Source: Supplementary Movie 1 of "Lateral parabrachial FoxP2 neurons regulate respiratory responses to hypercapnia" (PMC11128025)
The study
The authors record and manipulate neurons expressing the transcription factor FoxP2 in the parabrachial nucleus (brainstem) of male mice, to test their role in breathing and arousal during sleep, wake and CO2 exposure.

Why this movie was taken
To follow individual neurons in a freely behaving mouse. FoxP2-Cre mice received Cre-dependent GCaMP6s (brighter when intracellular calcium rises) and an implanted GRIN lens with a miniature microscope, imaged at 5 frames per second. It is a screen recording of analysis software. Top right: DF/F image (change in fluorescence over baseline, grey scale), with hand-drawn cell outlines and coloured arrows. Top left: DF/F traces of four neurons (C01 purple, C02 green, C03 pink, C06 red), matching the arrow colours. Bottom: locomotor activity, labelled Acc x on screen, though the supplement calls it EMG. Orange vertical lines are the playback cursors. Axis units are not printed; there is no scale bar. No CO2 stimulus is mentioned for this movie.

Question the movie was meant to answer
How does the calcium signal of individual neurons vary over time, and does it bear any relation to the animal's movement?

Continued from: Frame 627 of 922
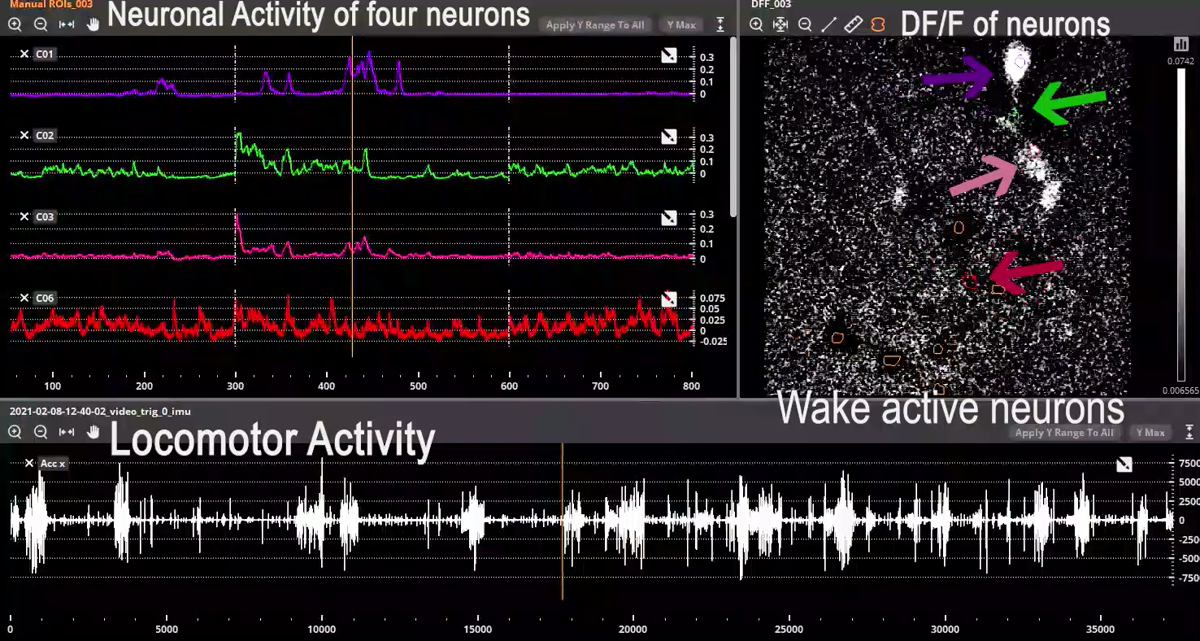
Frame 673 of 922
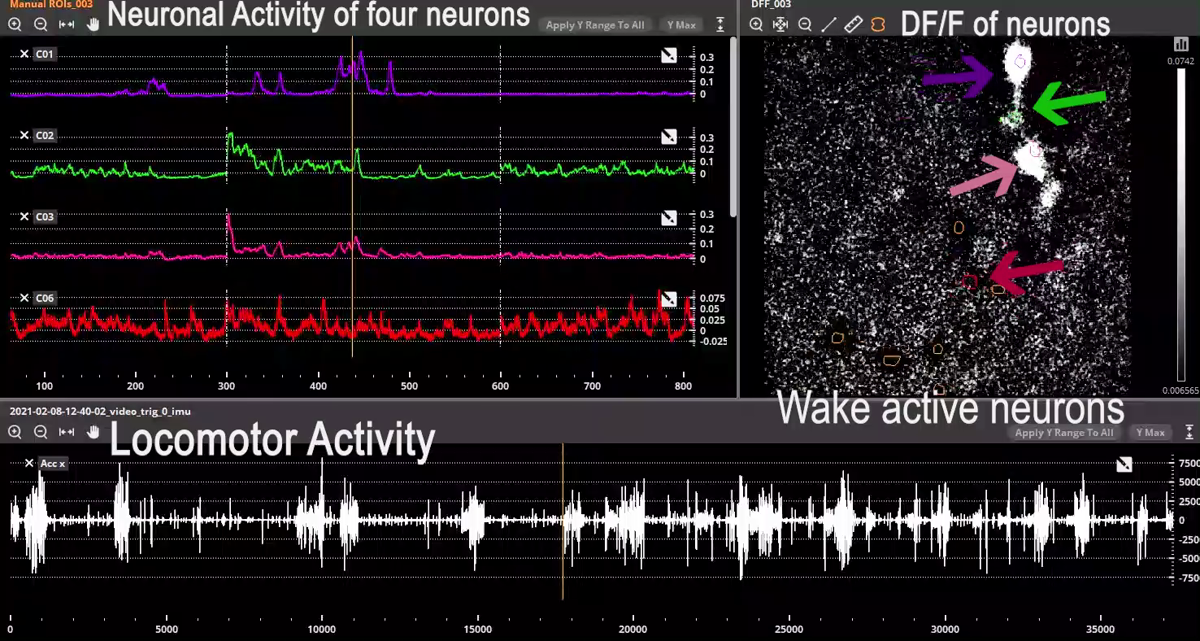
C03 now fires in two distinct bouts while C01 stays continuously active, so a sustained pattern and a pulsed one run side by side. C03's soma first weakens, swells to saturation midway, shrinks within a few seconds, then swells again about five seconds after the first peak. That spacing leaves GCaMP6s time to fade, and C03's own trace pulses too, so it probably fired two spike clusters. C01's trace itself rises again to about 0.25, a change its saturated soma hides.

An elongated body overlapping C03's lower edge and the larger source beyond it brighten and dim with C03 both times. They may be local C03 dendrites, or second cells sharing this input; the farther source's solo activity favours a second cell. Slight tissue movement could add to such joint pulsing.

C02 stays a faint remnant with one brief partial flicker, so input sustaining C01 does not now drive it strongly. A process running from C01 toward C02 brightens late, probably a C01 dendrite. C06 remains quiet and the bright-ended process has faded. The locomotor trace is still low, so neither firing pattern accompanies a visible movement burst.

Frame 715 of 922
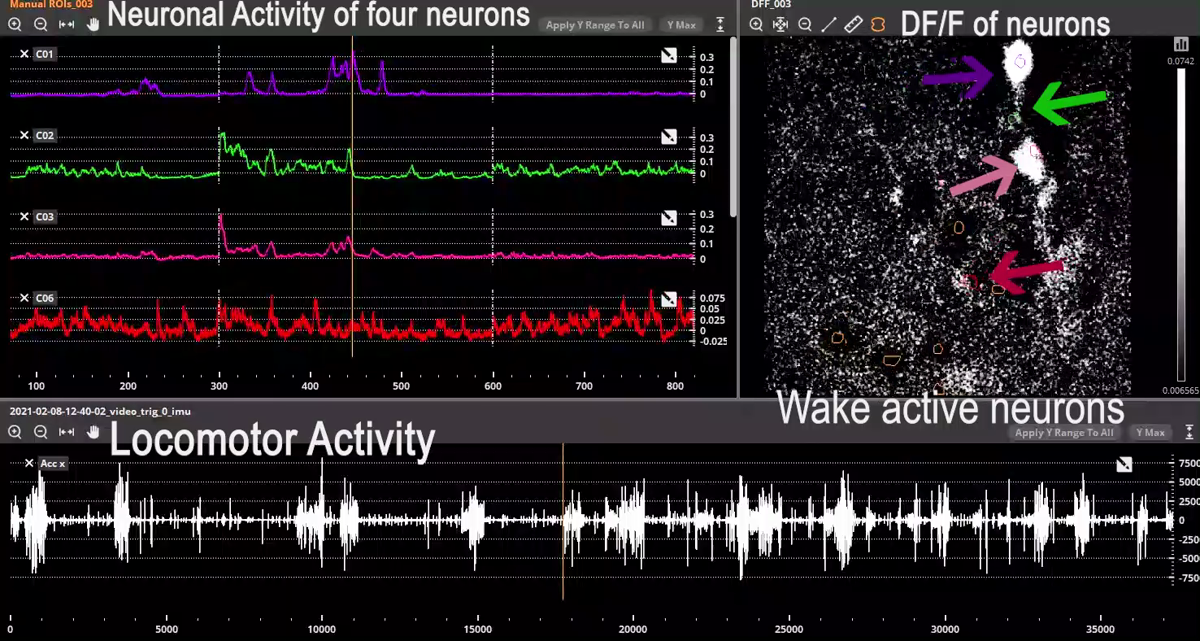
C02 rejoins the active group with a brief, strong transient while C01's sustained firing dips and then builds to its largest peak. C02's soma goes from a faint remnant to saturation within about three seconds, holds for a few more, and is nearly dark again by the end. A short spike burst followed by calcium clearance fits this.

C03 peaks together with C02, its trace reaching about 0.15 as C02 reaches 0.2. A curved process beside C03 lights up with that peak and fades with it, so it is probably a C03 dendrite. Meanwhile the elongated body overlapping C03's lower edge goes dark, and C01's trace dips. As C02 and C03 decline, C01 climbs to about 0.34, and in the last second the overlapping body flashes back to saturation. These cells may therefore fall into two groups driven in turn, though one exchange cannot show inhibition and a small shift in focus could mimic part of it.

The larger source beyond C03 dims at C02's peak and brightens again with C01's second climb. A patch beside C06 and the bright end of the unoutlined process also activate late, while C06 shows no clear transient. The locomotor trace stays low, so C01's largest peak comes without a visible movement burst.

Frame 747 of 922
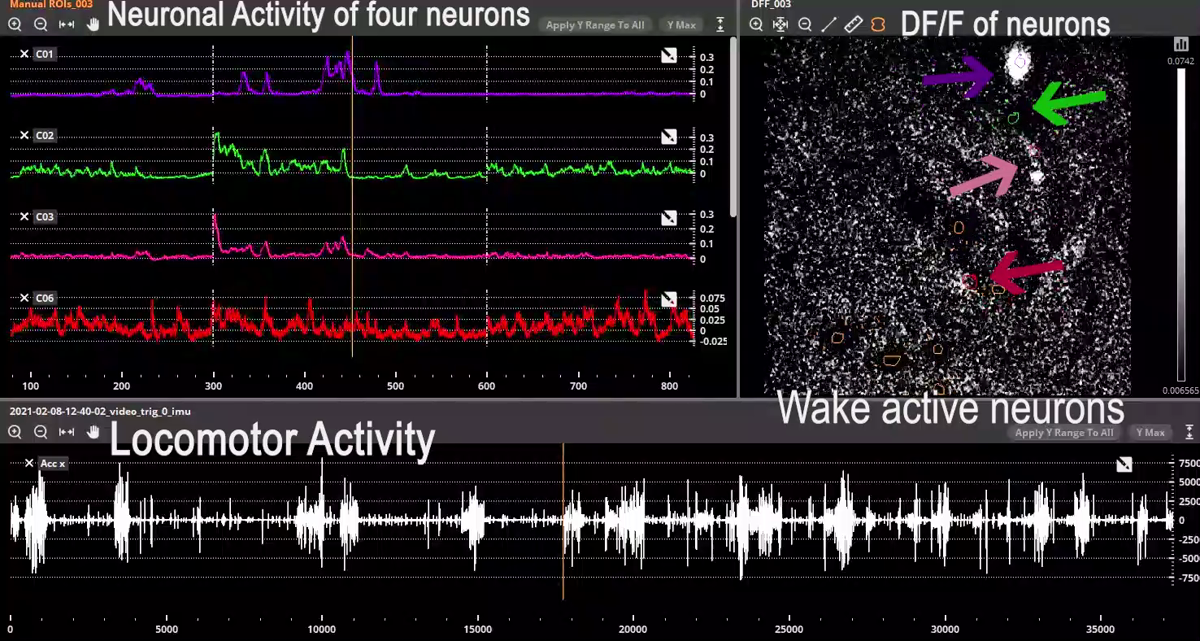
The second shared episode is winding down, with C03 already declining and C01 now following. C03 and the elongated body overlapping it are reduced to a faint patch within about three to four seconds, leaving a compact bright spot just beyond. That spot outlasts C03 again, favouring a second cell, though a locally active dendrite remains possible. The larger source beyond it goes dark.

C01's trace falls from 0.34 to about 0.1, so its firing probably drops from the start of this interval, although its soma looks saturated almost throughout because the display tops out below that level. Its process toward C02 dims well before the soma, as expected if a thin neurite, with more membrane per volume, clears calcium faster.

C02 stays dark. The diffuse band below C03 brightens further as C03 fades, then dims; it is probably neuropil or out-of-focus cells with their own timing. The patch beside C06 stays lit, while C06 shows no clear transient. The locomotor trace is low here, so no movement burst marks the end of the episode.

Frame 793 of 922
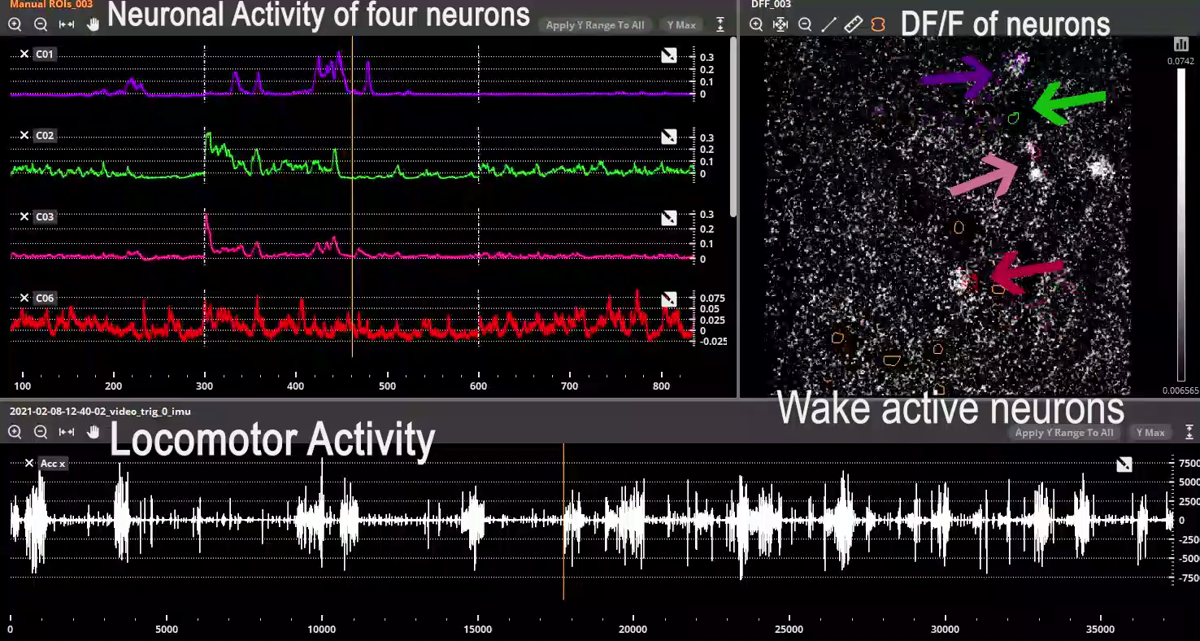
C01's sustained bout ends and the second shared episode gives way to a lull among the upper marked neurons, while a different cell becomes active. C01's remaining bright soma collapses to a faint patch within about four seconds and its trace nears baseline. This fits firing largely stopping and calcium being cleared.

C02 stays dark, with its trace slightly below zero. Spiking that raised its average baseline may have ceased, though baseline drift is possible. The compact spot just beyond C03 remains bright while C03 is weak, again favouring a separate cell or process.

An unoutlined soma-sized spot farther from C03, where a brief flicker appeared in the first shared episode, emerges late and brightens over about three seconds, probably a neuron firing a spike cluster. Its onset, with the other cells quiet, suggests separate input. A patch beside C06 brightens, dims and partly recovers; it is centred off C06, so it probably belongs to an adjacent cell whose light gives C06's trace only a small bump. The locomotor trace is still low, so these events do not accompany a visible movement burst.

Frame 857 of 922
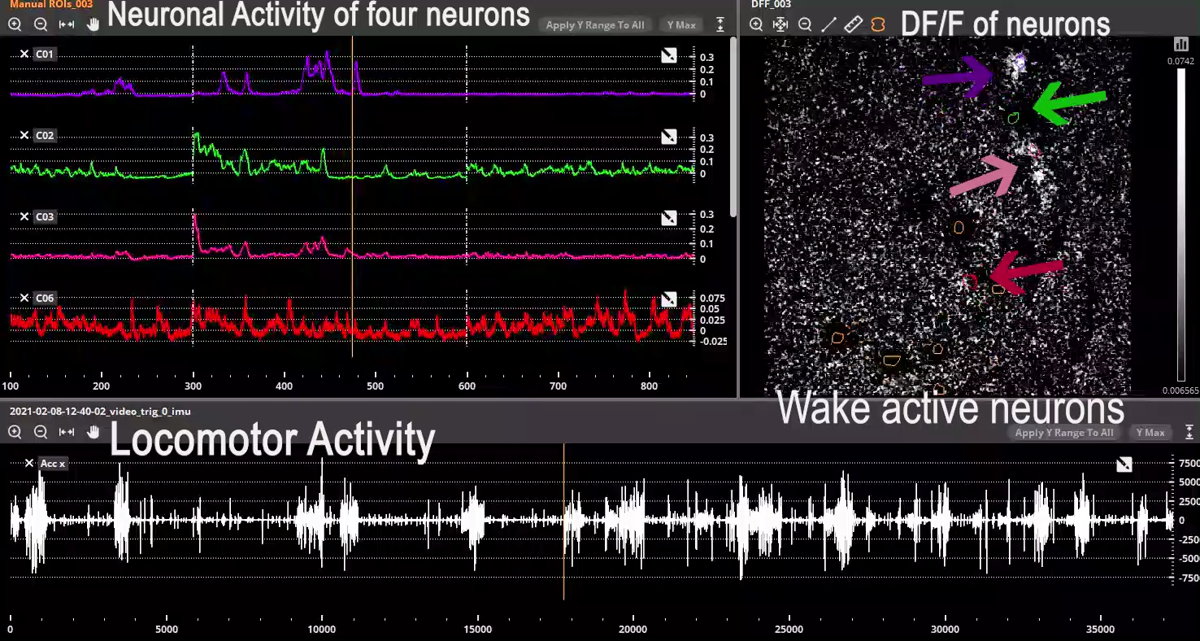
A small group is briefly active mid-interval, and then C01 begins to stir while C02 stays off, so drive can return to some cells without engaging their neighbours. C03 brightens with its curved side process, probably a dendrite, and the patch beside C06 flares at the same moment. C03's trace reaches only about 0.06 and C06's about 0.04, so these are weak signals. The patch fades within about two seconds, whereas C03 takes several. Their coincidence hints at shared input, though slight tissue movement could contribute.

C01's soma is nearly dark until the last few seconds, then glows at partial brightness with its trace near 0.05, probably light spiking that has not yet become a burst. C03 has faded by then, so the two cells are not recruited together this time. The compact spot beyond C03 stays bright throughout, and the larger source beyond it only flickers late.

The patch is centred beside C06's outline, so it is probably an adjacent cell, although a misplaced outline could miss part of C06. The unoutlined neuron farther from C03 fades within about four seconds, as one brief spike cluster would. The locomotor trace stays low up to the cursor, with the next burst now close.

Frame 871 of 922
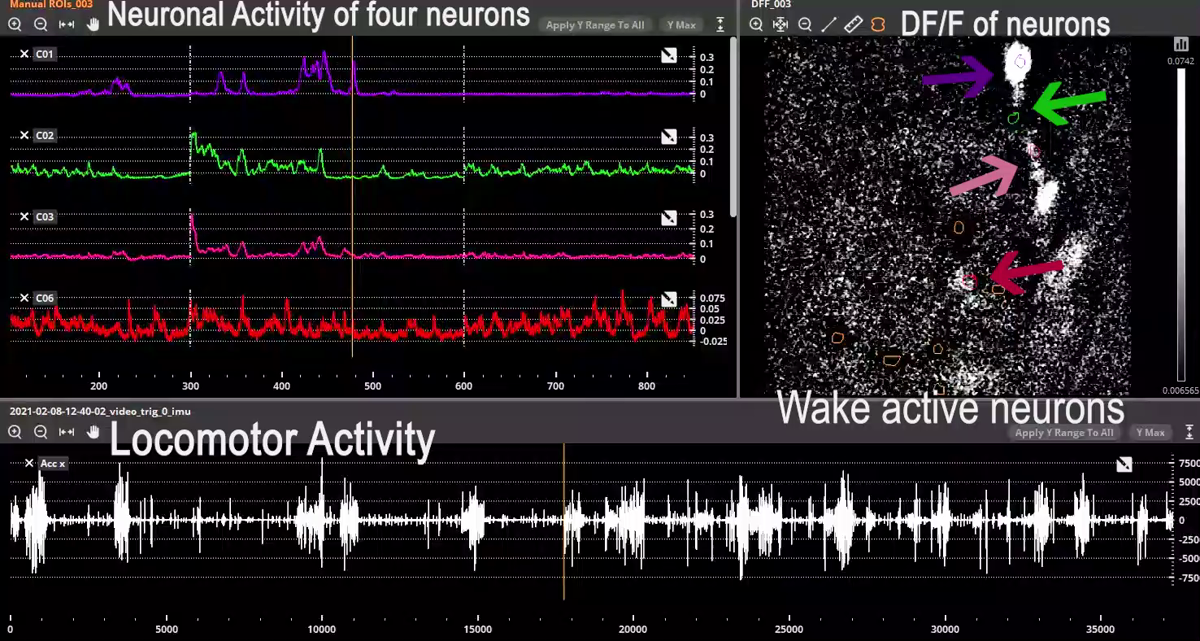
C01 now fires a strong burst and, almost in step, several unmarked sources light up, so a new shared episode recruits a different subset of the population. C01's soma goes from a partial glow to full saturation within about a second, and its trace climbs steeply towards a peak near 0.26. Its process toward C02 brightens too, probably a C01 dendrite, while C02's soma stays dark.

The larger source beyond C03 becomes compact and saturated at the same step, distinct from the small spot nearer C03, with C03 itself only a weak, narrow streak. This again favours a separate neuron. The patch beside C06 and a diffuse band near it, probably out-of-focus cells or neuropil, also brighten. The patch soon dims, while C01 and the farther source stay full.

Onsets within about a second in separated places suggest a shared excitatory input. Tissue movement could contribute, though dark C02 and other outlined cells argue against a uniform brightness shift. The locomotor cursor is nearing the edge of a burst. At this zoom, times within about half a minute cannot be separated, so whether the episode precedes or accompanies that movement is unclear.

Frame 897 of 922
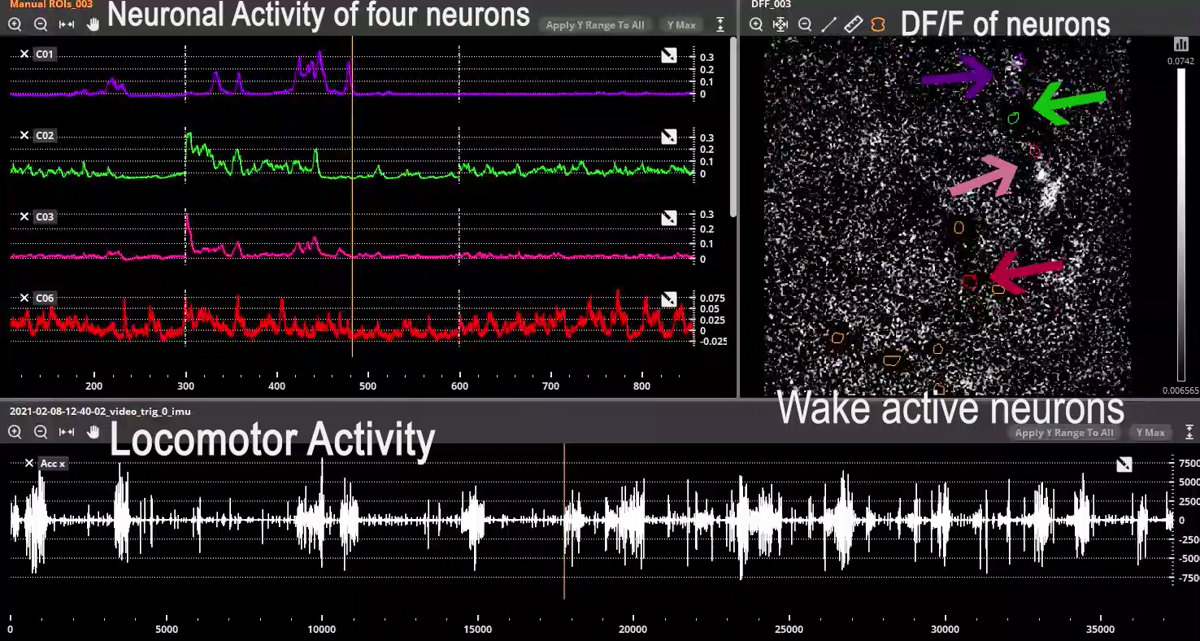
C01's burst has ended and the third shared episode comes apart, with each source switching off on its own course. C01's soma stays saturated for about two seconds, then shrinks to a faint patch over about three, as expected if spiking largely stops and calcium is pumped out. Its process toward C02 fades first, again consistent with faster clearance in a thin neurite.

The larger source beyond C03 behaves differently: it all but vanishes within about two seconds, leaving the compact spot nearer C03, then refills while C01 is still declining. A second spike cluster probably caused this, so the shared input need not hold these cells in step afterwards. C03 stays weak, again favouring a separate neuron.

The patch beside C06 disappears early, while the diffuse band near it outlasts it, so they probably have different sources. C02 remains dark. The C01 trace drawn ahead stays nearly flat, so this looks like its last large burst in the displayed recording. The locomotor cursor is close to the leading edge of a burst, too close at this zoom to order the two.

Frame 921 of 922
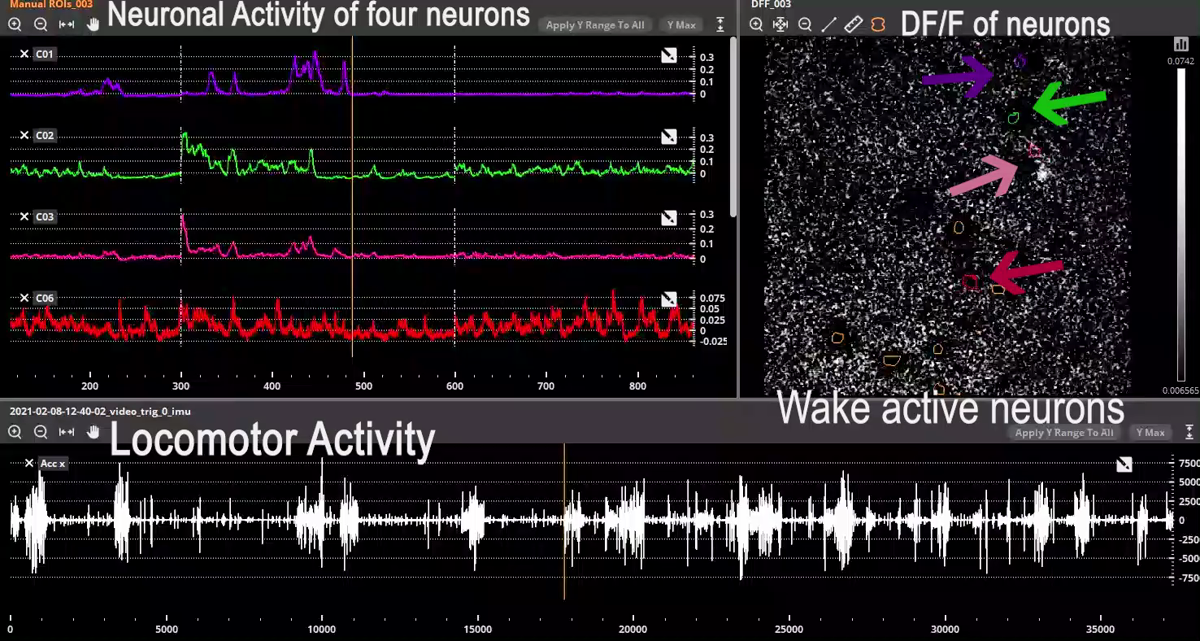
The marked neurons end the movie in a lull, and the last strong activity is in the unoutlined sources beyond C03. C01's remaining patch fades into the background and its trace sits at baseline, so its calcium has been cleared without new detectable firing. C02 and C03 stay dark, and C06 shows no clear transient.

The larger, farther source dips, re-brightens midway and then fades within about two seconds, as a last spike cluster would. The compact spot nearer C03 persists. The two have behaved independently, so they are probably two cells, or a soma and a neurite with separate calcium. The diffuse band near C06 also weakens.

Across the movie, these neurons fire in individual bouts, punctuated by shared episodes with changing membership, which suggests common input layered on cell-specific drive. The locomotor cursor has crept forward by about three minutes on its axis, matching the calcium playback, and stops at the leading edge of a burst. Nearly all this activity therefore falls in a low-movement stretch, so strong calcium does not seem to need vigorous movement; only the third episode lies too close to the burst to separate.

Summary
Lateral parabrachial FoxP2 neurons fire in bouts of their own, punctuated by episodes shared among changing subsets, which suggests common excitatory input layered on cell-specific drive. Spiking raises calcium, which GCaMP6s reports as fluorescence that fades as calcium is cleared. The calcium cursor covers about 185 axis units in 921 frames, matching 5 frames per second, so the axis is almost certainly in seconds.

C02 and C03 began high at the start of a recording segment, possibly with an onset artefact, and C01 broke its silence at about 25–40 s. All four marked neurons co-activated briefly at about 47–59 s. C02 then fired largely alone, with one C06 transient at about 99–106 s. A second episode (about 112–153 s) engaged C01, C02 and C03 without C06. C01 was sustained and peaked near 144 s at about 0.34, C03 pulsed, and C02 gave one late transient, together with C03's largest pulse of the episode, before going silent. C03 and a patch beside C06 flared weakly together near 165 s. A third episode (about 171–179 s) joined C01 to unmarked sources. The marked neurons ended in a lull at 184 s.

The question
The movie answers this partly. It clearly shows that calcium varies on a cell-by-cell basis over seconds to tens of seconds, with occasional co-activation (frames 233–297, 565–747, 857–897).

Its relation to movement is only partly resolved. The locomotor cursor creeps forward by about 176 axis units, close to the calcium cursor's 185. In the paper's second movie, from the same accelerometer file and zoomed in, the two cursors advance second for second. The first two episodes therefore fall in a low-movement stretch, whose swings are far smaller than the bursts and no larger than those in the second movie, labelled REM sleep, where the authors report that the same four cells are active. Strong calcium does not require vigorous movement. The third episode lies within about half a minute of the next burst, too close at this zoom to order. The authors describe these cells as peaking in active wake; this stretch, without EEG, cannot confirm the sleep–wake state.

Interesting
First, shared episodes change membership (frames 273, 627, 871). FoxP2 neurons may form overlapping groups sharing some inputs. Co-activation is fairly certain, its cause is not. Longer recordings with light-spill correction, breathing and EEG could test whether it exceeds chance and follows breaths or arousal; silencing candidate inputs could test the cause.

Second, unoutlined sources lie beside C03: a compact spot that stays lit, a larger source farther on that pulses when C03 is dim (frames 305, 333, 871, 909), and an elongated body overlapping C03's lower edge that flashes on and off (frames 649, 673, 715). They are probably neurons that the analysis missed, though locally active dendrites or small focus shifts are possible. Source-separation analysis and two-photon imaging could decide.

Third, C02 gives a sharp transient after a long bout, then falls slightly below baseline while C01 continues (frames 715–747) and stays silent to the end. Selective inhibition, withdrawn drive or a slow afterhyperpolarisation could explain this, as could baseline drift. I am moderately sure of the silence and unsure of its cause. Repeated events, a calcium-independent reference signal and slice recordings with current injection or synaptic blockers could separate these.

